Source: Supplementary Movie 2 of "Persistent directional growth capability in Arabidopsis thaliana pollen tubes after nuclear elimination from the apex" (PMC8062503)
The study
A pollen tube contains a vegetative nucleus and two sperm cells. The authors express a mutant callose synthase only in sperm cells (SC-cal), so that the wall material callose builds up around them, and examine the transport of nuclei and sperm cells and the behaviour of the tube.

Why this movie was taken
To look at the physical relation between the vegetative nucleus and sperm cells. Tubes grow out of cut wild-type pistils onto medium (semi-in vitro). The pollen parent is hemizygous for SC-cal linked to the nuclear marker H2B-tdTomato (RHT), so 'RHT -' tubes lack SC-cal and 'RHT +' tubes carry it. All tubes have the nuclear envelope marker RANGAP1-mNeonGreen (green); the sperm cell plasma membrane marker mRUBY2-SYP132 is also present. Magenta is presumably the red channel: mRUBY2, plus tdTomato in nuclei of RHT + tubes. The file opens with an RHT - clip and ends with an RHT + clip, over a grey transmitted-light-like background. Printed clock in minutes, 0 at the first frame and 30 at the last; it probably restarts between clips. Scale bar 20 µm.

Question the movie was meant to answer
How are the vegetative nucleus and sperm cells arranged and linked, if at all, over time in tubes without and with SC-cal?

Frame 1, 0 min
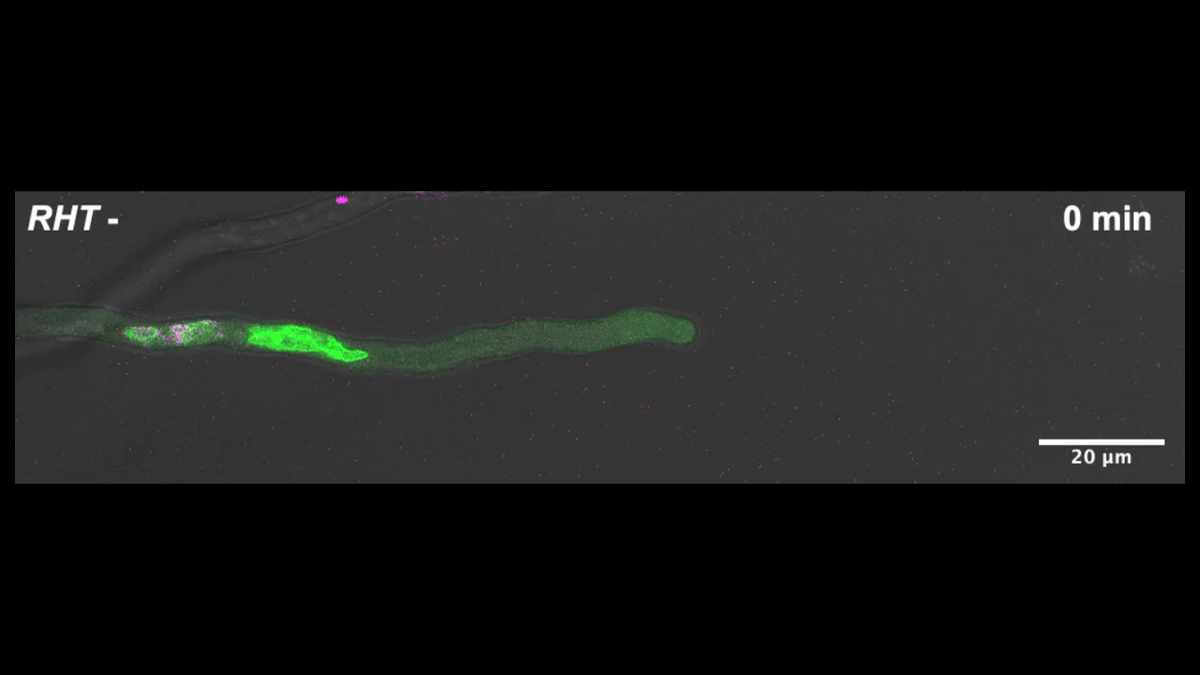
An Arabidopsis pollen tube is a single tip-growing cell carrying two smaller cells inside it. Its cytoplasm holds the vegetative nucleus and a joined pair of sperm cells, which cannot swim and must be carried to the ovule. In other work these travel together as the male germ unit, usually with the nucleus leading and a thin extension of the front sperm cell touching it. Cytoskeletal motors and nuclear envelope proteins are implicated in moving them. Callose deposited around the sperm cells should test whether that contact and transport depend on a normal sperm cell surface, and whether the nucleus can advance alone.

This tube lacks SC-cal, so it sets the normal baseline, and it shows the usual order. RANGAP1 strongly marks the envelope of a vegetative nucleus stretched to nearly 20 µm, its narrow end pointing forward about 50 µm behind the tip, perhaps drawn out by pulling forces. The two sperm cells follow in tandem, with weaker RANGAP1 signal and patches of SYP132 concentrated near where they meet. About 5 µm separates them from the nucleus, and no bridge is resolved; a fine membrane extension could be too faint or out of focus. Diffuse RANGAP1 fills the cytoplasm to the tip. One frame cannot yet show growth or coordinated movement.

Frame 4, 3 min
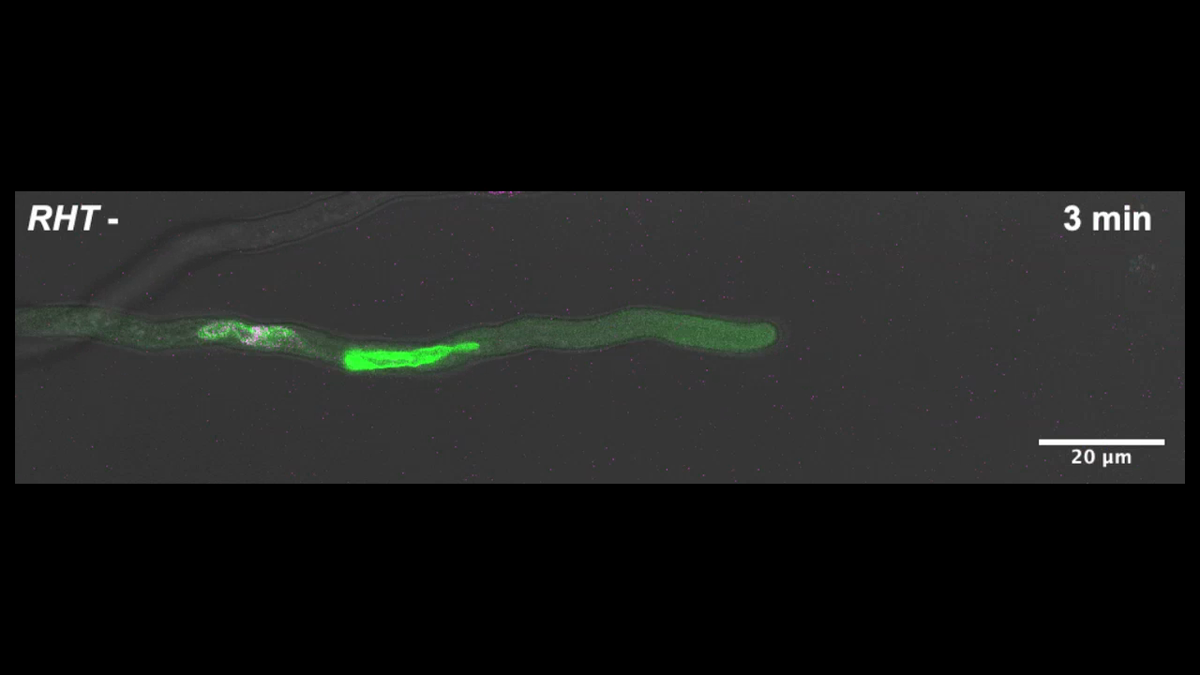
The tube is growing, and it carries nucleus and sperm cells forward as a loosely coupled unit. The tip advances steadily, about 13 µm in 3 min. The vegetative nucleus covers about 17 µm, slightly closing its distance to the tip, so it is actively transported rather than simply keeping pace with growth. Its RANGAP1-marked envelope reshapes every minute, with the narrow end leading and lengthening, as expected if cytoskeletal motors pull on a pliable nucleus.

The sperm pair stays joined but moves unevenly: it barely advances, jumps about 9 µm between 1 and 2 min, then slows again. The gap to the nucleus therefore widens, shrinks and reopens between roughly 4 and 8 µm, suggesting a stretchable link, though separate transport at similar average speed could also do this. Sparse SYP132 signal now appears in the gap and at the nucleus's rear, most clearly at 2 min. This is probably the front sperm cell's membrane extension, the bridge not resolved at the start, but it is too faint and patchy to prove continuous contact.

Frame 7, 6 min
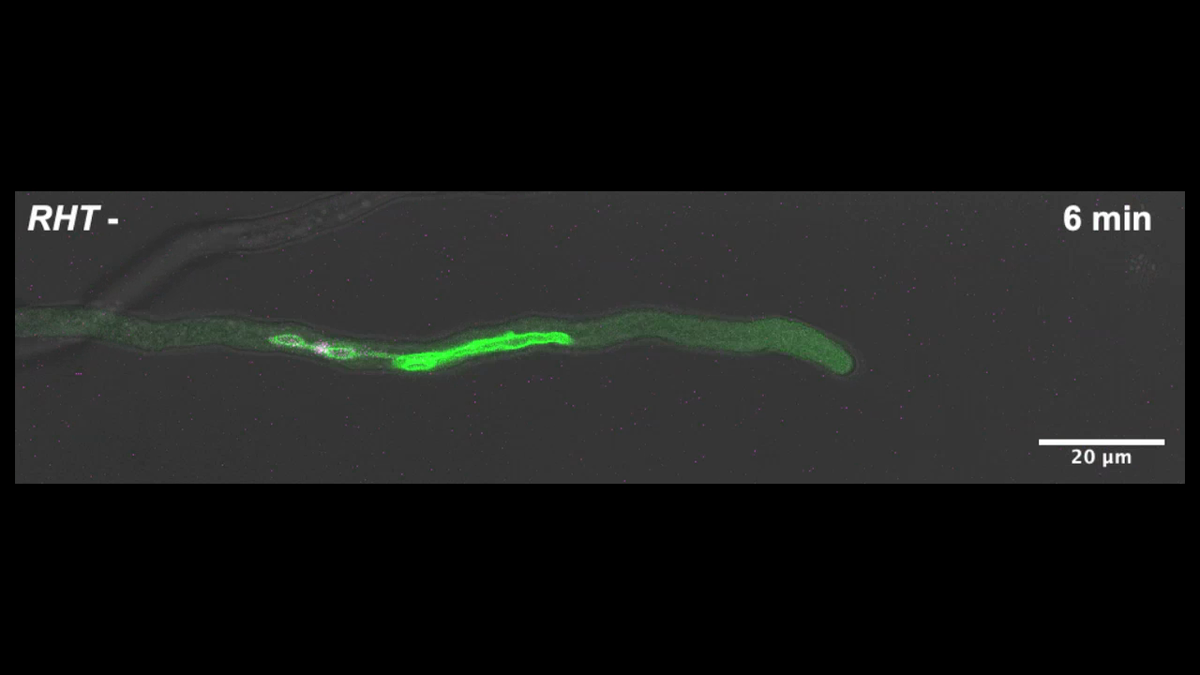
The nucleus and sperm cells now look physically linked, yet the nucleus does not simply tow the sperm cells. From 3 to 5 min the rear of the vegetative nucleus stalls while its front creeps ahead, and the sperm pair keeps coming at about 4 µm/min, cutting the gap from 8 to roughly 2-3 µm. A short strand carrying SYP132 already bridges that narrow gap at 5 min. The sperm cells therefore probably have their own transport, by motors or cytoplasmic flow.

In the last minute the nucleus surges, its front by about 10 µm and its rear by 7 µm, leaving it nearly 28 µm long. The sperm pair holds its pace, so the gap reopens to about 6 µm and the strand lengthens to span it, with RANGAP1 signal and sparser SYP132. This strengthens the earlier guess of an extensible membrane projection from the front sperm cell. The sperm bodies also look slimmer from 5 min, perhaps stretched, though focus could contribute. Tip growth stays steady at 4-5 µm/min, unaffected by the uneven movement behind it.

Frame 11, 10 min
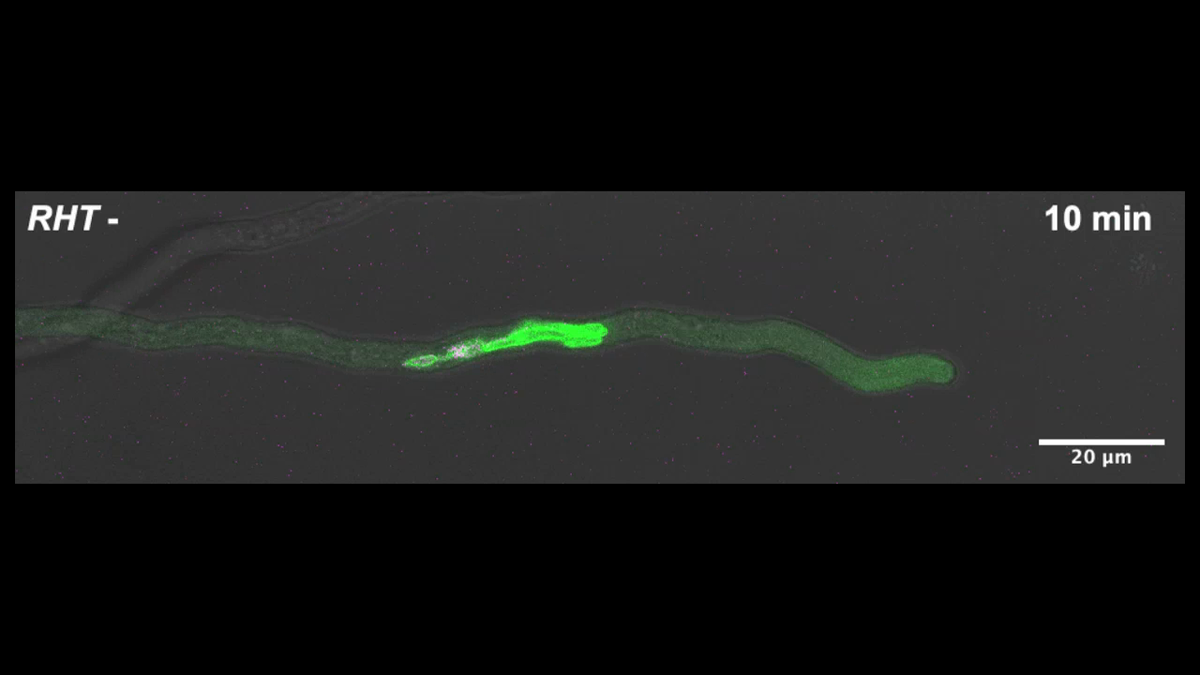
The nucleus and sperm cells can reverse together, so transport here is bidirectional and not a steady forward haul. From 6 to 7 min the whole unit surges about 10-15 µm toward the tip. By 8 min the nucleus and both sperm cells have slid back by about 10 µm each, while the tip keeps extending at 4 µm/min. This shared retreat, with a thin SYP132- and RANGAP1-bearing strand reaching from the front sperm cell toward the nucleus, strengthens the case for coupling. A common reversal of motors or cytoplasmic flow could also move them in parallel.

The sperm pair then rushes forward about 15 µm in one minute while the nucleus gains only 3-5 µm. The 8-9 µm gap closes within that minute, and the front sperm cell abuts the nucleus at both 9 and 10 min. A slack tether cannot push, so this catch-up supports sperm cell transport separate from towing, or elastic recoil of the strand. The nucleus shortens from 28 to 20 µm, with a blunt, lobed front and tapered rear, as if forward pull has eased. It now lies about 55 µm behind the tip, up from 45 µm.

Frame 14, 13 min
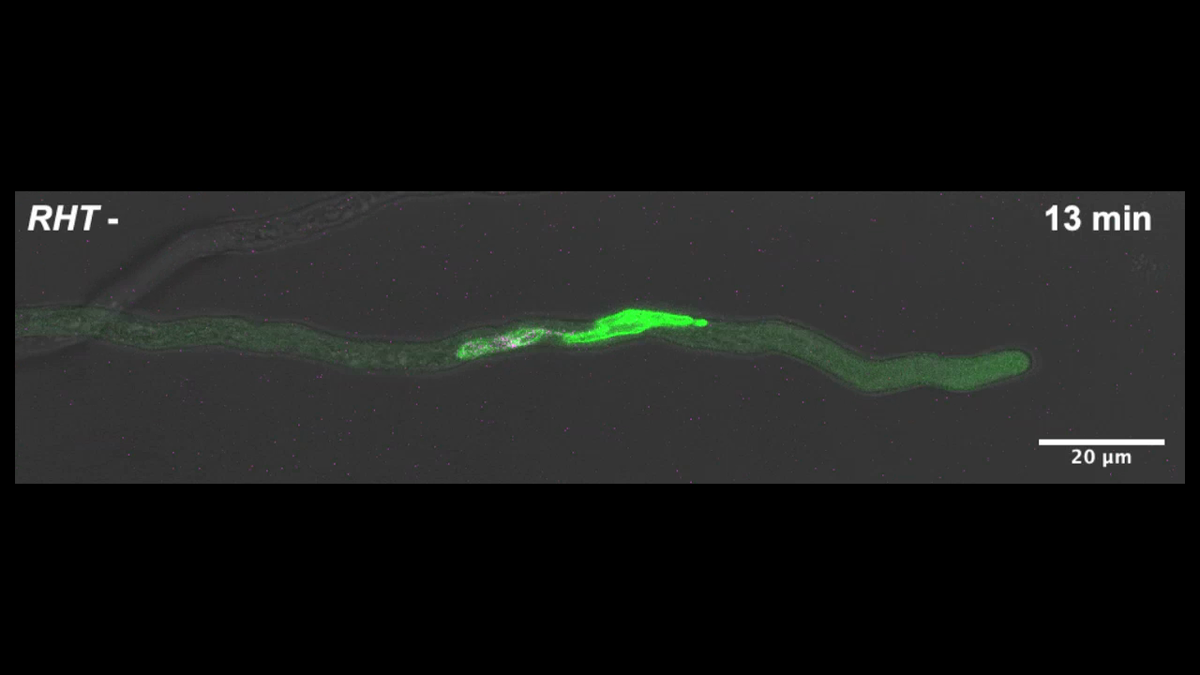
The vegetative nucleus takes the lead again, and the sperm cells follow more slowly on a re-extended link. The nucleus moves forward about 8, 5 and then 2 µm in successive minutes, while the sperm pair covers about 5, then 2, then 2 µm. The contact made at 10 min therefore opens into a gap of roughly 3 µm by 12 min, which then stops widening. SYP132 runs from the tapered front sperm cell across this gap, reaching the nucleus's rear at 13 min, the best evidence so far for a plasma membrane projection. The matched slow pace in the last minute fits a tether limiting separation, though the gap has been wider before, so shared slowing of transport is equally possible.

The nucleus regains a narrow, beaked front and stretches to about 22 µm, so forward pull has probably resumed at its leading end. The tip still grows at about 4 µm/min, and the nucleus closes to about 50 µm behind it.

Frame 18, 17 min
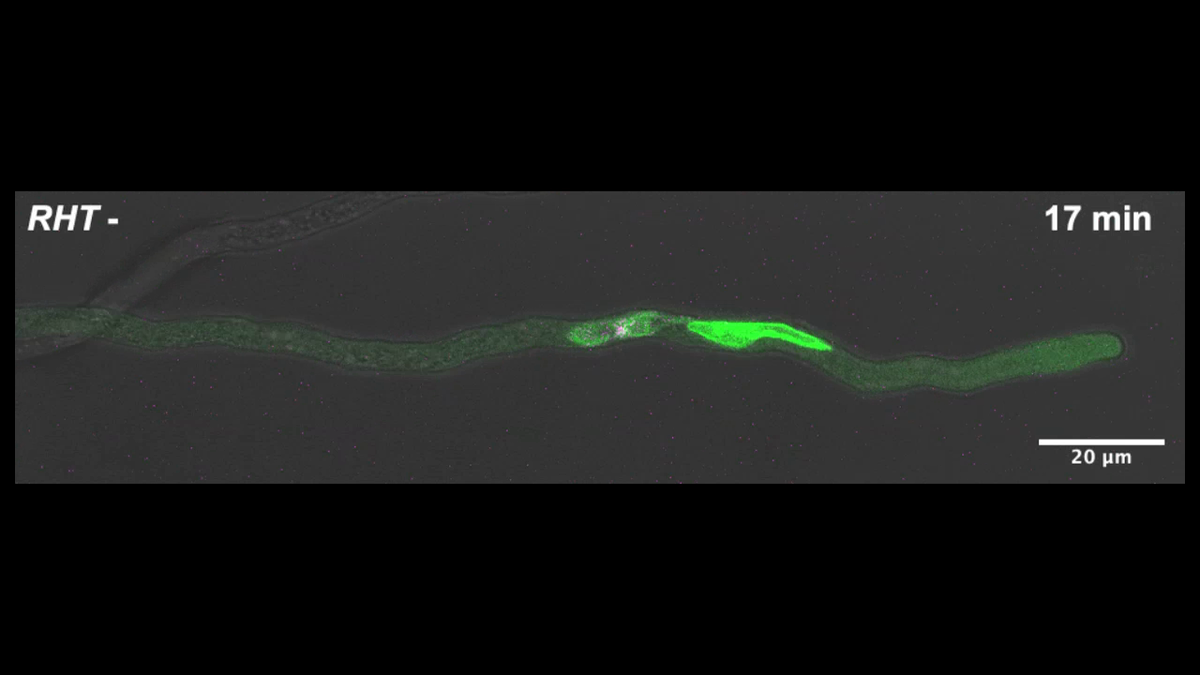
The nucleus and sperm cells again reverse together, then run forward at nearly matched speed, which fits mechanical coupling better than the earlier uneven steps did. By 14 min the sperm pair and the nucleus's rear have slipped back about 4 µm, with a tapered strand bearing SYP132 and RANGAP1 signal still reaching the nucleus. The nucleus restarts first, its rear advancing about 4 µm while the sperm cells gain only 1-2 µm, and the gap opens to about 6 µm or slightly more. Both then cover roughly 8-10 µm, then 11-12 µm, in successive minutes, with the gap easing to about 5 µm and changing little.

This order suggests that the nucleus takes up slack and then tows the sperm cells, though a shared burst of motor activity or flow could carry both. At 15 min the strand extends from the front sperm cell but fades before the nucleus; it is not clear at 16 min, probably because of focus, and spans the gap again at 17 min with sparse SYP132. SYP132 stays concentrated where the sperm cells meet, and they remain joined throughout.

The tip still grows at just under 4 µm/min, so the nucleus falls to nearly 60 µm behind, then closes to about 47 µm.

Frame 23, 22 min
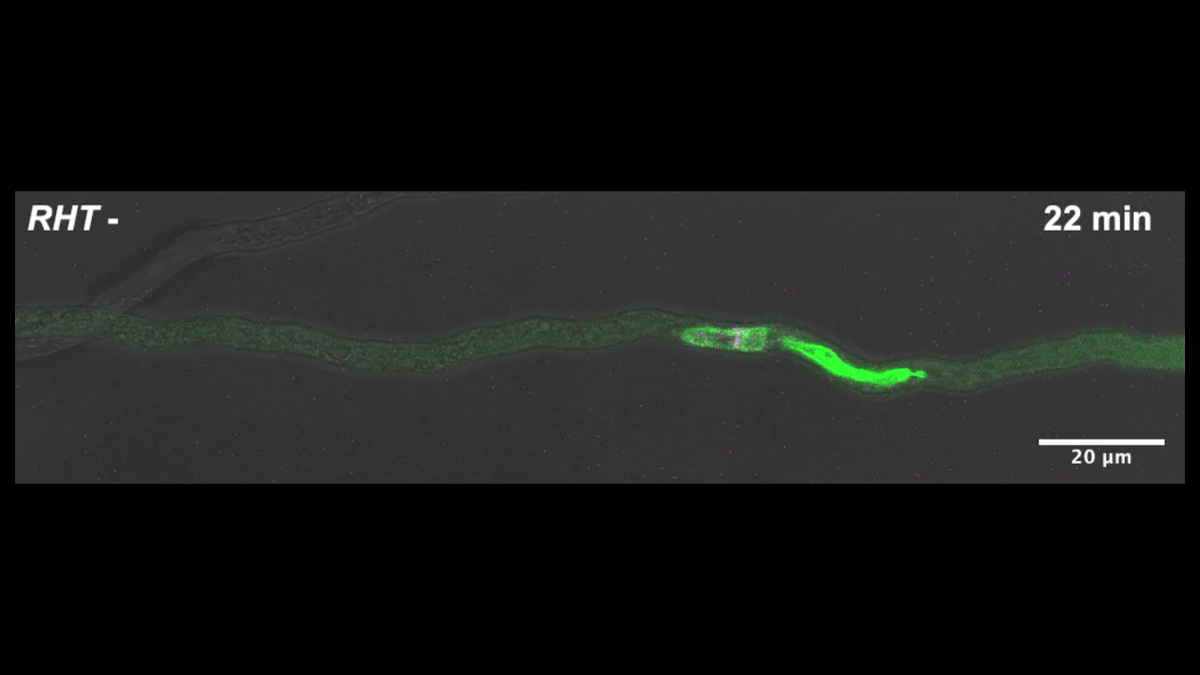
The vegetative nucleus moves in stops and starts and contracts while the sperm cells catch up, which again argues that the nucleus does not simply tow them. From 17 to 19 min its front stalls just before a bend in the tube while its rear advances about 5 µm, so it shortens from 23 to 17 µm. The bend may resist it, or forward pull may have eased. Its moving rear first opens the gap to about 8 µm. The sperm pair then accelerates, covering about 13 µm from 19 to 21 min, and comes up against the nucleus. The nucleus's front gains about 6 µm in the first of those minutes and then halts again, so the sperm cells catch it by outrunning it. Elastic recoil of the tapered strand visible at 19 min could close the gap, as could separate sperm cell transport.

In the last minute the nucleus's front shoots about 11 µm around the bend, led by a thin, knobbed beak, as if pulled at its leading end. The sperm pair barely moves, reopening a 2-3 µm gap. SYP132 now forms a band across the sperm-sperm junction, so they stay joined.

The tip grows about 4 µm/min until it leaves view after 19 min.

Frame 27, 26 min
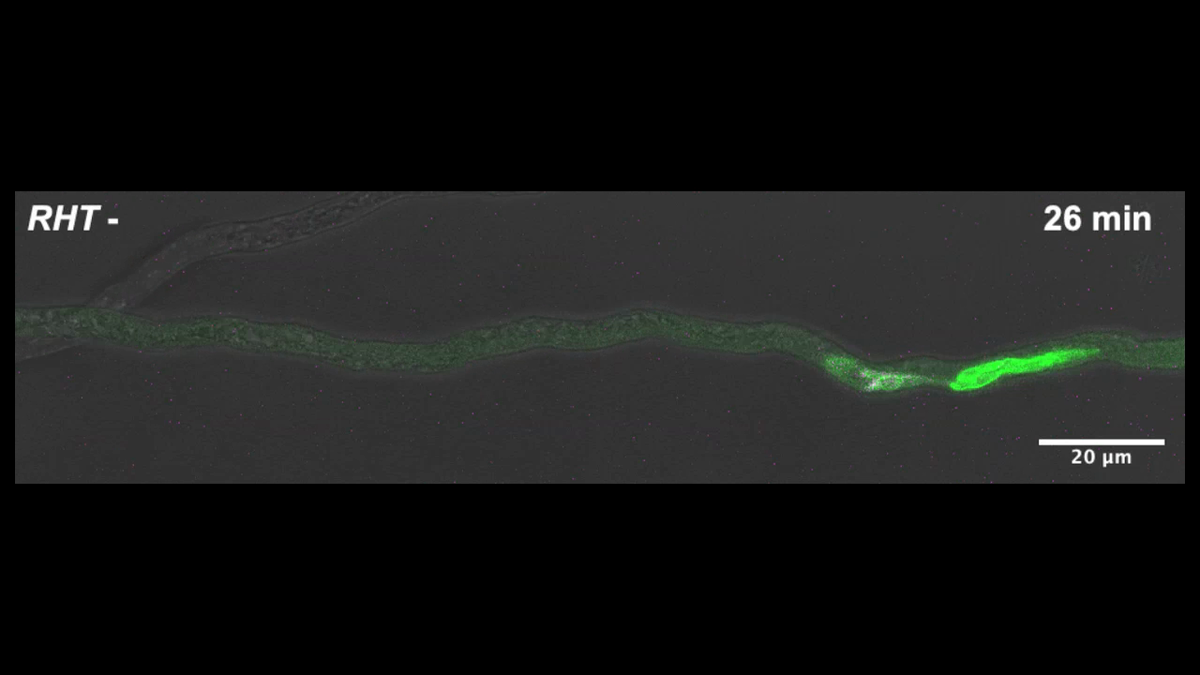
The vegetative nucleus and sperm cells pass through the bend as a linked train, and the link now stretches under what looks like tension. From 22 to 23 min the sperm pair holds still while the nucleus's front creeps ahead about 3 µm. The pair then moves about 8 µm and meets the nucleus, whose rear also advances, so the sperm cells reach it by outpacing it, not because it stops.

From 24 min the sperm cells keep a steady 8 µm/min, bending with the tube, while the nucleus accelerates, its front gaining about 9 and then 12 µm. By 26 min the gap is about 7 µm. The front sperm cell tapers into a strand bearing SYP132 and RANGAP1 signal that meets a small point at the nucleus's rear, the clearest sign yet of a membrane projection attached there. The sperm pair does not speed up as the gap opens, so the strand probably yields elastically rather than towing rigidly; attachment itself remains unproven.

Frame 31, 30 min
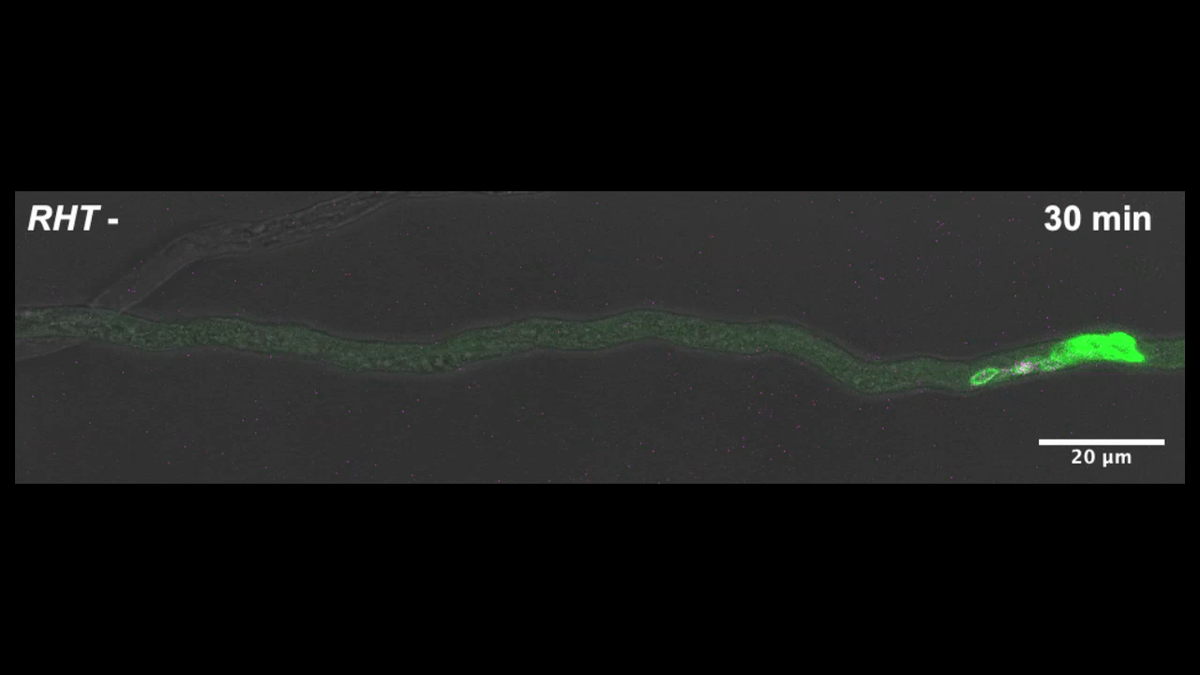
The vegetative nucleus contracts from its rear as its front slows at a second, gentler bend, and the sperm cells close in behind it. From 26 to 30 min the nucleus's front gains only about 7 µm while its rear gains about 18 µm, so it shortens from roughly 24 to 13 µm and becomes blunt and lobed. As at 17-19 min, the bend may resist it or forward pull may have eased.

The sperm pair recovers the stretched gap in one minute, moving 8-9 µm, then slows to about 2 µm before accelerating to about 6 and 8 µm/min. At 28 and 29 min a 2-3 µm strand, with SYP132 along it at 29 min, again joins the front sperm cell to the nucleus; by 30 min they abut. Elastic recoil could explain the first catch-up, but later speeds roughly match the nucleus's rear, consistent with coupling or shared transport.

RANGAP1 now outlines the sperm nuclei as rings, with SYP132 between them. Thus without SC-cal, the link stretches and shortens repeatedly, and the order never changes.

